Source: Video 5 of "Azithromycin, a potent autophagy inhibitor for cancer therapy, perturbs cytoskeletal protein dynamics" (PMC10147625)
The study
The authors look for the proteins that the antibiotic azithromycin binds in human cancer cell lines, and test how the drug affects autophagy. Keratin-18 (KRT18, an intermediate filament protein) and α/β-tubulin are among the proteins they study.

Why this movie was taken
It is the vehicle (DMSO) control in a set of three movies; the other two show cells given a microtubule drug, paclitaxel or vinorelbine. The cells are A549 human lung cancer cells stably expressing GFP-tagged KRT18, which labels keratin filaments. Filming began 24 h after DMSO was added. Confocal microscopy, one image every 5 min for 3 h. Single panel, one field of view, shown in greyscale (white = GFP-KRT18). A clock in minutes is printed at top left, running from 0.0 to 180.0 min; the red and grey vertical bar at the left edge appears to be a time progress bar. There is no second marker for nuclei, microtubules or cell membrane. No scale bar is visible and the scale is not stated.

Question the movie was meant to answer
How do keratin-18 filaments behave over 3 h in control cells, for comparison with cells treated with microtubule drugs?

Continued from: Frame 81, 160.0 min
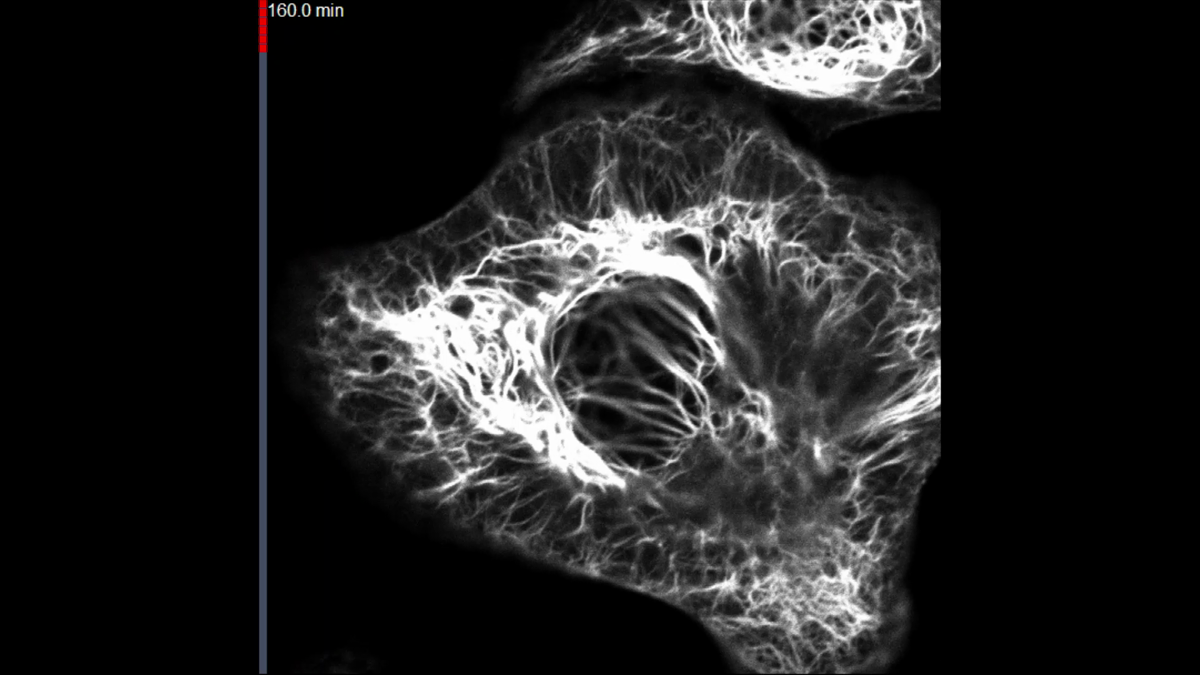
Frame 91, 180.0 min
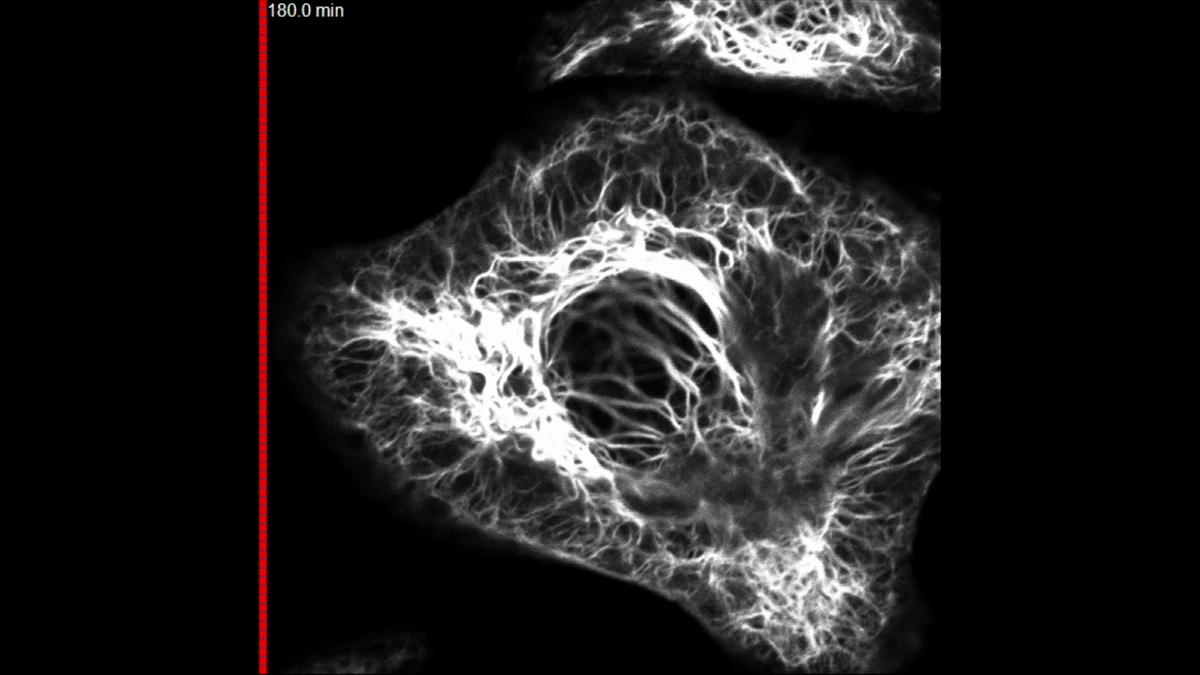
The cell is rebuilding connections between the nuclear cage and its periphery. From about 170 min a cable links the cage's lower end to the outer mesh, partly bridging the gap left when the belt parted, so the network can reconnect across such a gap. On the side facing the upper neighbour, the arc stops moving inward at about 165 min and opens into loops that reach slightly outward again, while a marginal strand steadily thickens into a bundle. This could begin another round of assembly and inward movement.

Toward the hazy zone, the small mesh flattens against the nucleus, and the lower crossing strands, separate and nearly parallel at 160 min, join into a branched net. They persist, but their connections change, probably through sliding and lateral bundling. The lower protrusion pulls back slightly; its brightness fluctuates, but its filaments converge on a lasting node, suggesting focused tension. The upper neighbour's arm shortens and thickens as that cell's body shifts along the slit, so its extension was temporary.

Over 3 h, this control cell kept its cage, turned it by about 30° with its crossing strands, and continually remodelled its keratin without wholesale network collapse. That is the baseline for the drug movies.

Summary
Keratin-18 pairs with a type II keratin to build a tough but adjustable scaffold. In this A549 cell, a thick cage surrounds the nucleus (inferred, unlabelled), strands cross it, and cables connect it to a fine peripheral mesh. By 15 min the nucleus and cage shift together toward the filament-poor hazy zone, suggesting physical coupling. Over 3 h the cage and its crossing strands also turn together by about 30°, two-thirds of it in the first 85 min, so the nucleus probably rotates with them. The cable toward the upper neighbour appears to snap at 35–40 min; its outer piece buckles, then approaches the cage between about 85 and 105 min. From 55 to 85 min, tip-side cables become wavy and gather against the cage. An arc facing the upper neighbour condenses by 120 min and packs inward by about 160 min, while fine mesh remains outside. The belt below the nucleus parts at 125–130 min, and a cable partly bridges that gap from 170 min. Fine keratin fills a new protrusion toward the lower neighbour's former position by 160 min. Inward movement with steady margins fits actin-dependent transport, known in other epithelial cells [PMC4805305]. Actin is unlabelled, however, and keratin also retracts inward when actin is disrupted [PMC7924876], so release of anchored, tensed bundles is an alternative.

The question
In this control cell, keratin filaments bundle, loosen, part, reconnect and move inward over minutes, while the nuclear cage and crossing strands persist and slowly turn. The network never collapses or breaks into widespread aggregates. The 0, 35, 85, 135 and 180 min frames show this balance best; the 35–40 and 85–105 min sequences show separation and transport.

The movie answers the control question clearly for this cell, but only partly for control cells generally: it follows one main cell in one optical plane. Several cells in the paper's 12 h DMSO movie also carry cages crossed by strands, so the architecture is not peculiar to this cell. Focus changes, such as those at 65, 85, 95 and 125 min, limit claims about brightness and breakage, and turnover was not measured. Drug effects require the other two movies.

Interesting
1. Cables appear to break and reconnect, perhaps letting the cell release tension without losing its network. The separations are clear in this plane, each within five minutes, but true breakage is only moderately certain. Fast three-dimensional imaging and laser cutting of cables could test it.

2. The cage is lopsided: by 180 min bundles are densest on the tip side, while the side facing the hazy zone stays open. Organelles such as the Golgi or centrosome may exclude filaments, or unequal inward flow may pile them up. The asymmetry is clear, its cause a guess. Golgi, centrosome and actin markers, plus photoactivated keratin, would separate these ideas.

3. The cage and the strands crossing the nucleus turn by about 30° in one direction, while the strands change from nearly parallel to a branched net by 180 min. Motors may rotate the nucleus with its cage attached, or uneven pulls from the periphery may twist the cage. The turn is fairly certain; its driver, and whether the nucleus turns equally, are unknown. Z-stacks with a nuclear or chromatin marker, and depletion of nesprin-3 or inhibition of dynein and myosin, would test this. Plectin loss alone may tell less, since keratinocytes without plectin keep their cage [PMC4805305].

